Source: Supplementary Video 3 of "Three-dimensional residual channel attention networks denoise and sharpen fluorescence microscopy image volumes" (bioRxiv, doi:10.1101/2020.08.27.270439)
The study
The authors adapt a neural network (RCAN, residual channel attention network) to 3D fluorescence image volumes. It is trained on matched low- and high-signal volumes, then applied to noisy recordings made by instant structured illumination microscopy (iSIM).

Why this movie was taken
It is a two-colour live test of the method, using dim illumination. A live human U2OS cell expresses pShooter pEF-Myc-mito-GFP (green, mitochondrial matrix) and mApple-Lamp1 (red, lysosomes). No drug or other treatment is described. Left panel: raw iSIM input. Right panel: the network's prediction computed from that same input, not a separate recording. Both are maximum intensity projections of volumes, so overlap of colours need not mean the structures touch in depth. There are 300 volumes, stated as 5.1 s apart; the printed clock runs from 0 to 1495 s (about 25 min). Scale bar 5 µm.

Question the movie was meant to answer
What can be seen of the mitochondria and lysosomes, and of their behaviour over time and relative to each other, in the raw data and in the network output?

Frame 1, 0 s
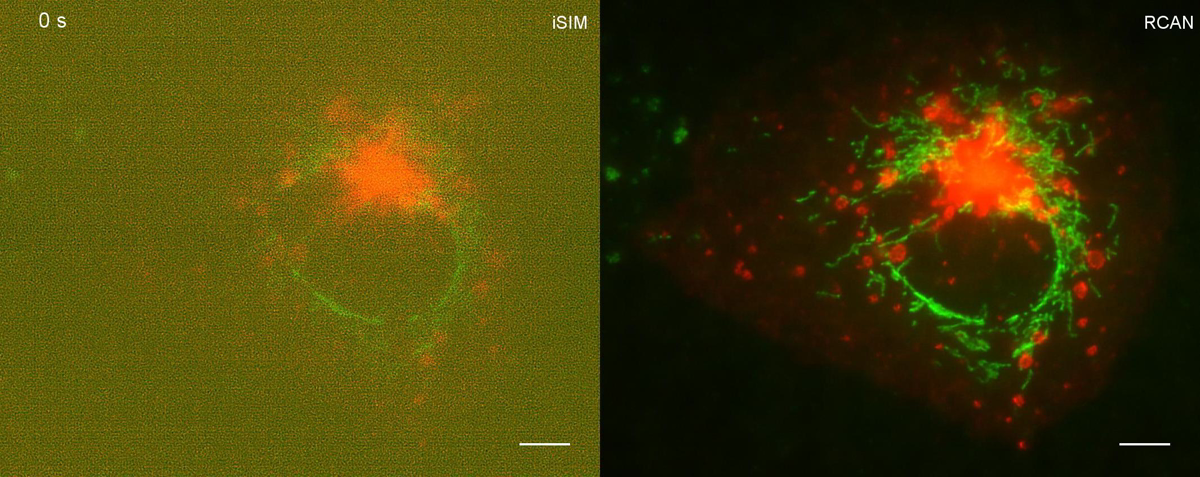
This interphase U2OS cell keeps most of its mitochondria and lysosomes close to the nucleus, which is unlabelled and appears as the dark oval they surround. Mito-GFP fills the mitochondrial matrix, and mApple-Lamp1 marks the membrane of lysosomes and late endosomes. In animal cells generally, dynein carries both organelles along microtubules toward the centrosome and kinesins carry them outward; mitochondria also fuse and divide, and lysosomes can contact them, sometimes at division sites. The untreated cell is being followed for about 25 minutes to see how much of this traffic survives dim illumination.

At the start, Lamp1 is concentrated in a dense mass against one side of the nucleus, probably around the centrosome and Golgi, with scattered vesicles farther out. Mitochondria form short tubules around that mass and longer ones curving along the nuclear edge, and the outer cytoplasm holds few. The raw data independently support the Lamp1 mass, the perinuclear mitochondrial arcs and several outlying vesicles. Separate fine tubules, and Lamp1 rims around larger vesicles that suggest swollen endolysosomes, are resolved only in the prediction. The faint Lamp1 haze outlining the cell, also predicted, may be surface or small-vesicle protein. Overlap beside the mass could be stacking in depth, and one frame says nothing about movement.

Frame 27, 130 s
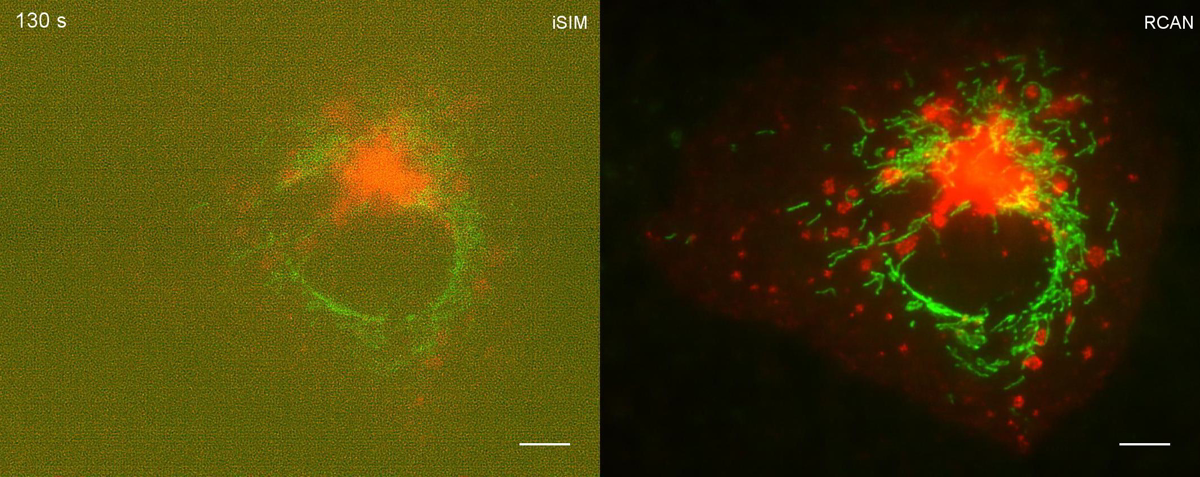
Traffic is local: the cell moves individual organelles while its overall layout holds. The Lamp1 mass stays against the nucleus and the long mitochondria along the nuclear edge barely shift, as expected if tethering and balanced dynein and kinesin pulling hold most organelles near the center. The raw data support this stability.

In the prediction, shorter mitochondria bend and change position, with a few separate tubules now lying farther out on the side away from the nucleus. Beside the left nuclear edge, a large Lamp1 vesicle goes from round to elongated by about 85 s, and the nearby edge of the mass gathers into a compact lobe. Pulling by motors, or vesicles clustering or fusing, could explain either change. Peripheral vesicles mostly make small moves. A Lamp1 spot now overlaps the end of the lower mitochondrial arc, which suggests proximity but not contact. Mito-GFP along the arc is already about a quarter brighter in the raw data over an unchanged background, so display scaling is not the cause; continued expression and GFP maturation are likely. No clear fission or fusion can be followed.

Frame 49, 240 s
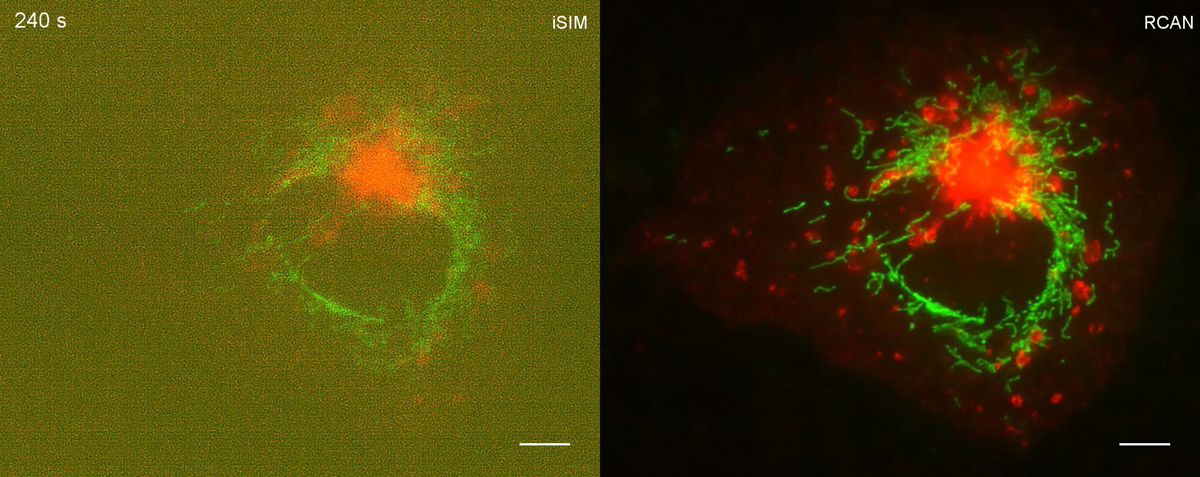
The cell now sheds a piece of its central lysosome pool. In the prediction, the Lamp1 lobe at the edge of the mass stretches toward the left nuclear edge by about 165 s and is separate by 185 s. By 205 s it has met the large vesicle there, which has itself shifted toward the lobe, and the pair stays clustered through 240 s. The raw data also show a Lamp1 patch now standing apart from the mass. Each partner covers only a micron or two, far slower on average than a continuous motor run, so stop-start or opposed pulling is likely. Both still look lobed, suggesting docking or clustering more than completed fusion.

Mitochondria bend around the meeting Lamp1 bodies: a thin tubule curves along the lobe's outer edge from about 185 s, and a neighbouring tubule hooks around the inner side by 230 s. Tethering or a shared microtubule track could do this, though the projection cannot show contact. The Lamp1 spot at the lower arc's end is gone, so that overlap was brief. On the far side of the pool, a free mitochondrial rod becomes linked to the network at about 185 s and stays linked, a probable end-to-end fusion that the raw data support only weakly. The perinuclear mitochondria otherwise keep their arrangement.

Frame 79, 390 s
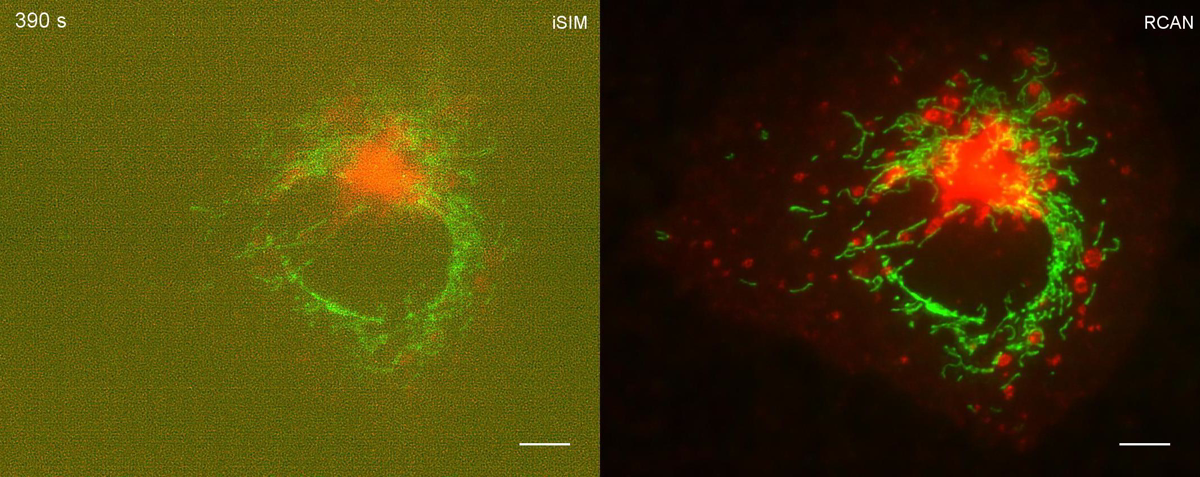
The cell now draws much of its detached Lamp1 cluster back toward the central pool, so the earlier "shedding" looks like a temporary excursion. The cluster loosens by about 290 s, stretches by 315 s, and its main part reaches the edge of the mass by 390 s. The raw data agree, with the separate patch becoming a faint streak near the mass. Separation and return over only a micron or two favours docking over fusion, and probably reflects dynein winning a tug-of-war with kinesin. The thin mitochondrion lining the cluster straightens along it by about 310 s and is partly left behind as the Lamp1 withdraws.

One vesicle goes the other way. It leaves the cluster at about 280 s, travels roughly 4 µm in 110 s and reaches the branched tip of the lower mitochondrial arc by 375 to 390 s, where the nearest branch looks thin and beaded but still continuous. Kinesin-driven movement on a second track is likely. Elsewhere, an elongated Lamp1 structure beside the mass compacts by about 290 to 315 s and stays alongside the same mitochondria through 390 s. Short Lamp1 projections form on the mass's nuclear side, mainly in the prediction. The mitochondrial arcs hold while free tubules bend.

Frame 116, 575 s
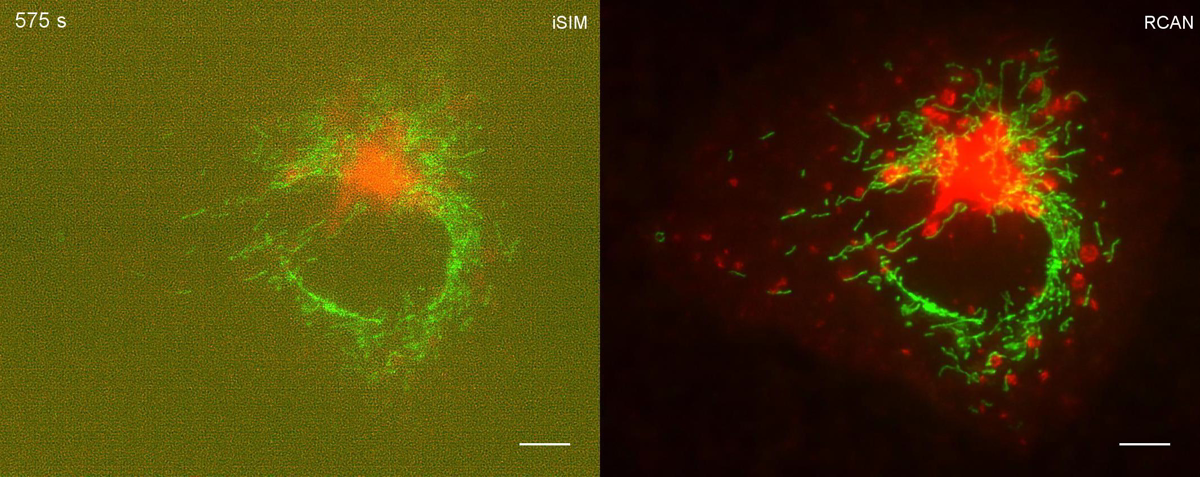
The cell now divides mitochondria while it pushes its lysosome pool out again. At about 395 to 400 s one branch of the lower arc's tip pinches off, roughly 1 µm from the Lamp1 vesicle that has just arrived there; raw GFP in the gap falls to near background and the fragment stays separate. At about 500 s a branched tubule farther out loses one arm, with a faint Lamp1 vesicle about 1 µm away. In HeLa cells, lysosomes marked 43 of 73 divisions, but only 3 of 100 contacts ended in one (PMC8429648), so nearness here does not prove a role.

The Lamp1 material drawn back by 390 s lies at the mass's edge through 480 s, then lengthens into a continuous arm from about 515 s, thicker and bulb-tipped at 575 s. The raw data show the same protrusion. Repeated excursions suggest a persistent microtubule track with shifting kinesin-dynein balance, though vesicles streaming into a row would look similar. A thin mitochondrion curves around the arm's tip and by about 560 to 575 s appears joined to the looped tubule at the pool, a possible fusion. The pool's nuclear-side projections withdraw. On its far side, a hooked tubule loses its hook between 515 and 545 s and looks straight. The perinuclear arcs hold.

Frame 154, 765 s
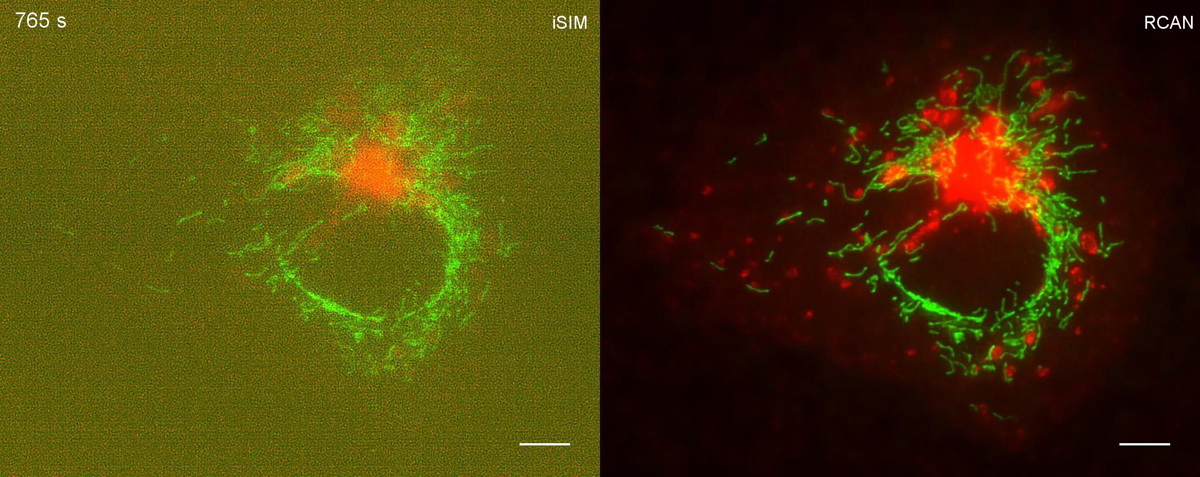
The cell detaches Lamp1 material from its central pool a second time, and a mitochondrial fragment goes with it. The arm keeps its attachment and bulbous tip until about 640 s, lengthens by 670 s and narrows or parts at its base by 700 s. By 765 s it is a thin row of lobes standing apart from the pool, and the raw data show the matching faint streak. Its tip gains only about 2 µm, so kinesin-driven movement is probably intermittent or opposed by dynein. The beaded form favours a file of vesicles over one stretched tubule, though the network could shape such fine breaks.

The mitochondrial tubule running from its loop at the pool along the arm thins at about 680 s and breaks by about 710 s; the raw data show the gap opening. The looped piece stays at the pool, while the outer piece, cupped around the Lamp1 tip, moves outward with it by about 2 µm. This looks like fission followed by shared movement. A tether through which Lamp1 vesicles tow or push the mitochondrion would explain it, and so would both using one track. Pulling may have helped the break. The mitochondrial arcs hold, and the central Lamp1 area looks smaller, perhaps from bleaching as well as export.

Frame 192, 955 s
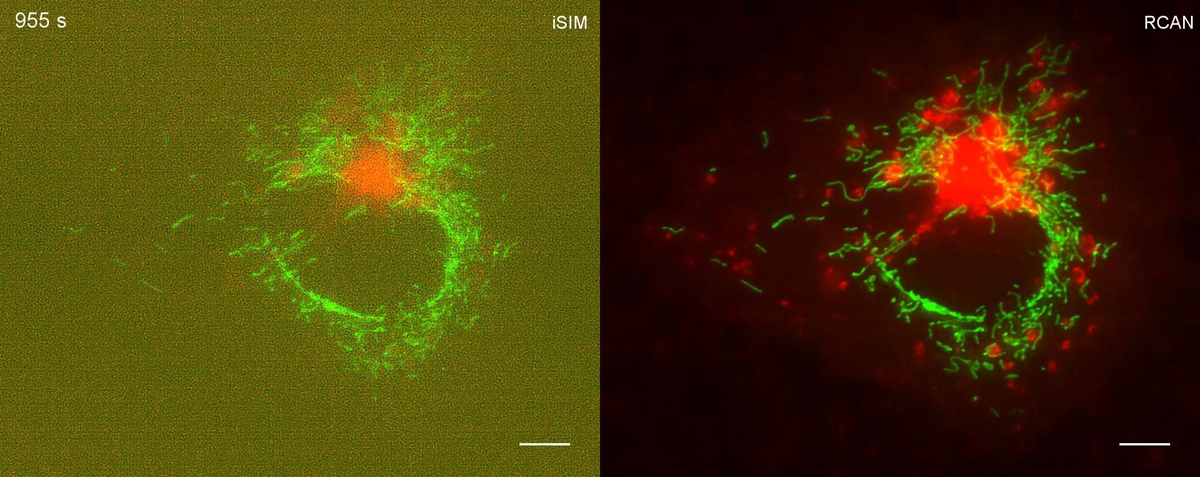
The cell reverses its second lysosome excursion and then starts a third along the same nuclear edge, so this is repeated back-and-forth traffic, not steady export. In the prediction, Lamp1 bunches at the outer end of the row at 795 s and thins into a streak reaching the pool by 830 s. It pulls in by about 2 µm between 830 and 890 s, then extends as a thin beaded arm by 955 s. The raw data support the streak at 830 s, but the later fine beading rests on the prediction. The renewed link makes the 765 s detachment uncertain: it may have been only a thinned connection. Shifting dynein-kinesin dominance on a lasting microtubule track probably explains the cycling.

The mitochondrial fragment that rode out with the Lamp1 tip is left behind when the Lamp1 withdraws at about 840 to 855 s, so any link between them is reversible. By about 875 s it can no longer be told apart from the tubules beside it, which suggests fusion, although stacking in depth would look the same. From then on the thin end of one of these tubules meets the outer end of the Lamp1 arm and is still there at 955 s. The perinuclear arcs hold.

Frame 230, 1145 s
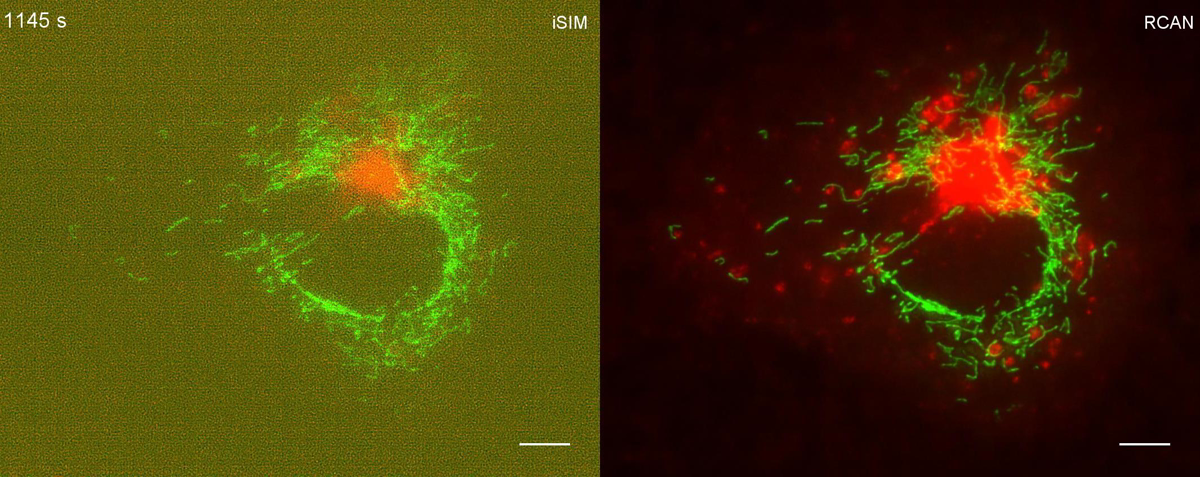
The cell partly reverses its third lysosome excursion and then stalls it. In the prediction, the arm is at full reach through 985 s, pulls back by about 1 µm by 1020 s, and then fluctuates as a thin, uneven streak near the pool through 1145 s. The thin mitochondrial tubule that meets its outer end keeps its tip within about 0.3 µm of it throughout, moving out and back with it by roughly half a micron. This fits an end-to-end tether or a shared track better than chance overlap, but projection cannot prove contact. Kinesin and dynein are probably near balance.

On the far flank of the nucleus, two Lamp1 bodies bridge between about 1020 and 1070 s and part again by 1095 s. That favours docking over fusion; in other live cells, tethered lysosomes also rarely fuse and mostly come apart (PMC9437119). Beyond the left of the pool, a short mitochondrial rod joins a dot-like fragment at about 1035 s, also in the raw data, a probable fusion. In the outer cytoplasm, an isolated straight mitochondrion bends into a hook.

More mitochondrial tubules show across the pool as its Lamp1 signal weakens; bleaching could explain this without lysosome dispersal. The perinuclear arcs hold.

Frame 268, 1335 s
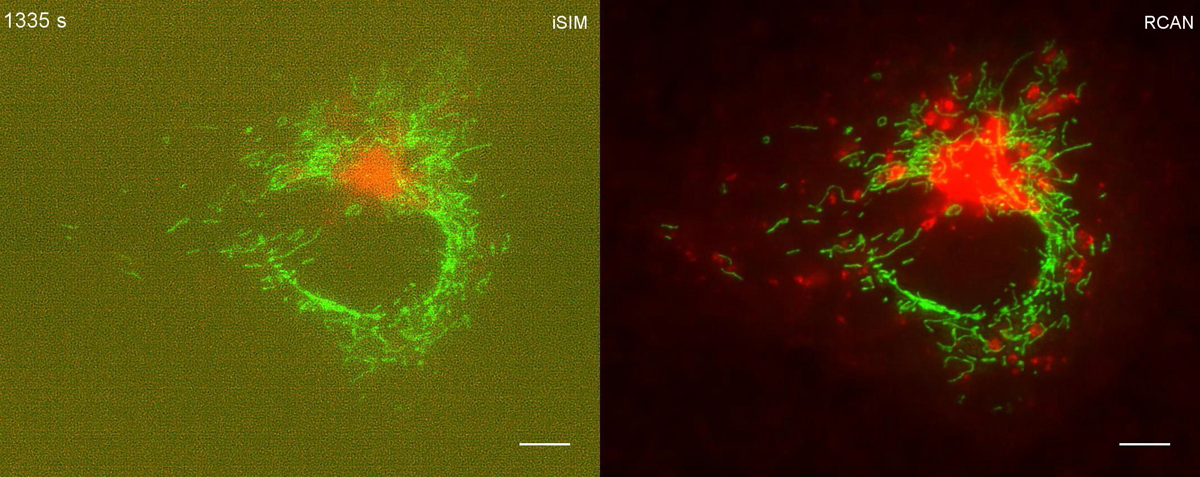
The cell ends its third lysosome excursion by gathering the material at its outer end rather than drawing it in. In the prediction, the thin beaded Lamp1 arm lasts through 1210 s, shortens by 1240 s and is a compact body by 1270 s, about 2 µm from the pool and joined to it only faintly. The outer end withdraws by only about 0.3 µm, and the mitochondrial tubule tip that meets it stays against it, so clustering at a tether or between balanced motors is likelier than a strong dynein pull. The raw streak is too faint to check the shape.

Mitochondria keep dividing. On the far flank, a curved tubule beside a large Lamp1 body breaks at about 1165 to 1195 s, leaving a stub against the Lamp1. Left of the pool, a long wavy tubule separates from the network at about 1320 to 1325 s, at a point bordered by a Lamp1 vesicle. Raw data show both gaps, but movement in depth could mimic a break.

A free fragment curls from rod to hook and closes into a ring by about 1280 s, also in the raw data. Bending or end-to-end self-fusion could do this. In other cells, such rings can mark oxidative stress, but the otherwise intact network gives little sign of it here. The perinuclear arcs hold.

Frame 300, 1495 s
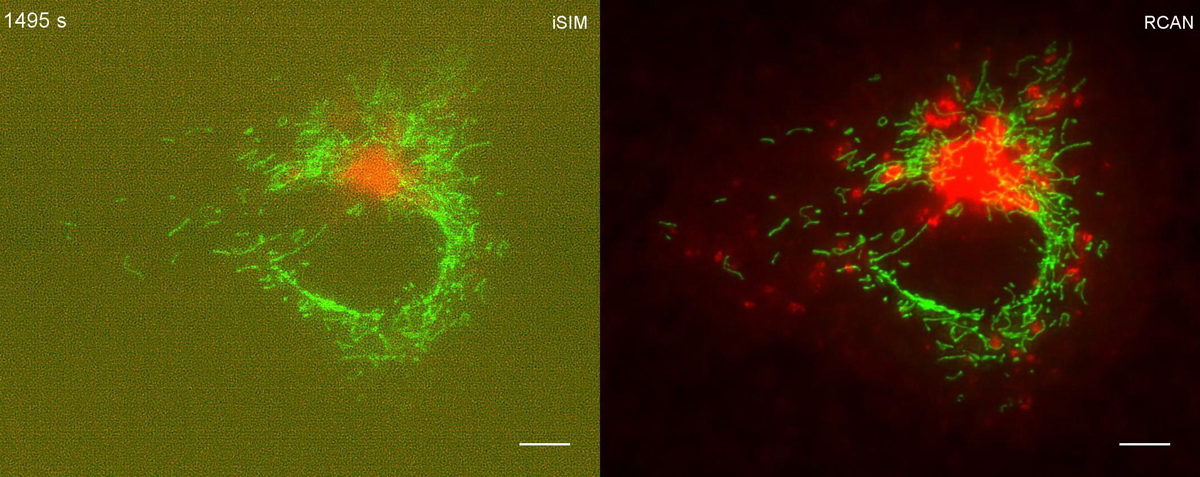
The cell holds the gathered Lamp1 material near the nuclear edge and lets it creep inward, without another clear excursion. In the prediction, this body loosens into separate lobes around 1415 s, regroups by 1440 s and ends near the pool. Brief separation favours clustered vesicles over one fully fused lysosome. Its outer end moves about 0.7 µm toward the pool, and the tip of the adjoining mitochondrial tubule moves in with it, staying within about 0.3 µm. The raw data show the tubule tip advancing. A tether between the two is plausible, but not proven.

In the outer cytoplasm, two isolated mitochondria join at about 1405 s into one branched body and stay joined to 1495 s, also in the raw data. This is the clearest fusion candidate. Left of the pool, the detached wavy mitochondrion forms an arch, breaks again at about 1435 s, and its inner piece curls into a hook by 1465 s. Near the lower arc, a Lamp1 vesicle stays cupped by a curved mitochondrion to the end, and a large Lamp1 body flanking the pool stays bordered by mitochondria.

The free mitochondrial ring persists, and the raw data confirm that the perinuclear network and central lysosome pool remain intact after 25 minutes. Raw mito-GFP has risen about 3.5-fold, whereas pool Lamp1 has fallen by about 28%.

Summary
This interphase U2OS cell holds most mitochondria and its central lysosome pool beside the nucleus while individual organelles move locally. From other work, dynein pulls both organelles toward the centrosome, kinesins pull them outward, and tethers hold them in place.

Lamp1 material left the pool along the left nuclear edge by 185 s and largely returned by 390 s, though one vesicle went on about 4 µm to the lower mitochondrial arc. It extended again from about 515 s, looked detached at 765 s and withdrew by 890 s. A third arm, out by 955 s, stalled and gathered by 1270 s into a body that crept toward the pool. Mitochondria moved with it: a fragment rode out with the Lamp1 tip after 710 s, and from about 875 s a tubule's tip followed its outer end.

Mitochondria also appeared to divide (about 400, 500, 700, 1180, 1320 and 1435 s) and to join (about 185, 570, 1035 and 1405 s). One curled into a ring by 1280 s. The perinuclear arcs persisted, and raw mito-GFP rose about 3.5-fold over a flat background as pool Lamp1 fell by about 28%.

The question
The movie answers this largely. The raw data show the lysosome pool and mitochondrial arcs (0 to 1495 s), the larger Lamp1 excursions (240, 575, 765 and 830 s) and, after averaging a few volumes, several mitochondrial breaks (400, 710, 1325 s), the 1405 s joining and the ring. The prediction adds thin tubules, vesicle rims and the close timing of Lamp1 and mitochondrial movements. Several breaks occur within about 1 µm of Lamp1, and some Lamp1 bodies stay beside the same mitochondrion for minutes. Fine beading and late Lamp1 shape lack raw support. Projections cannot establish contact or exclude overlap in depth, matrix continuity was not tested, and there is no matched high-signal recording of this cell.

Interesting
Lamp1 material and a mitochondrion move together along one perinuclear route: a fragment moves out about 2 µm with the Lamp1 tip (710 to 765 s), and a tubule tip follows the Lamp1 end within about 0.3 µm (875 to 1490 s). This could mean tethering or a shared microtubule. I am confident of the shared movement, unsure of the cause. Track both in 3D with labelled microtubules, use a split-GFP contact reporter, and perturb kinesin-1 or dynein acutely.

A mitochondrial branch pinches off at about 400 s, just after a Lamp1 vesicle reaches its base, and later breaks also lie near Lamp1 (about 700, 1180 and 1320 s). In HeLa cells, lysosomes marked 43 of 73 divisions (PMC8429648), but crowding could also explain it here. I am fairly sure of the breaks, unsure of a lysosome role. Compare distances with randomised positions, image Drp1 and ER, and alter Rab7 GTP hydrolysis.

A free mitochondrion, itself apparently joined from two pieces at about 1035 s, forms a ring from 1280 to 1495 s. It could reflect self-fusion, curling or mild light stress. I am sure of the shape, unsure of the cause. Photoactivate matrix GFP to test continuity, and vary light dose with a redox sensor.

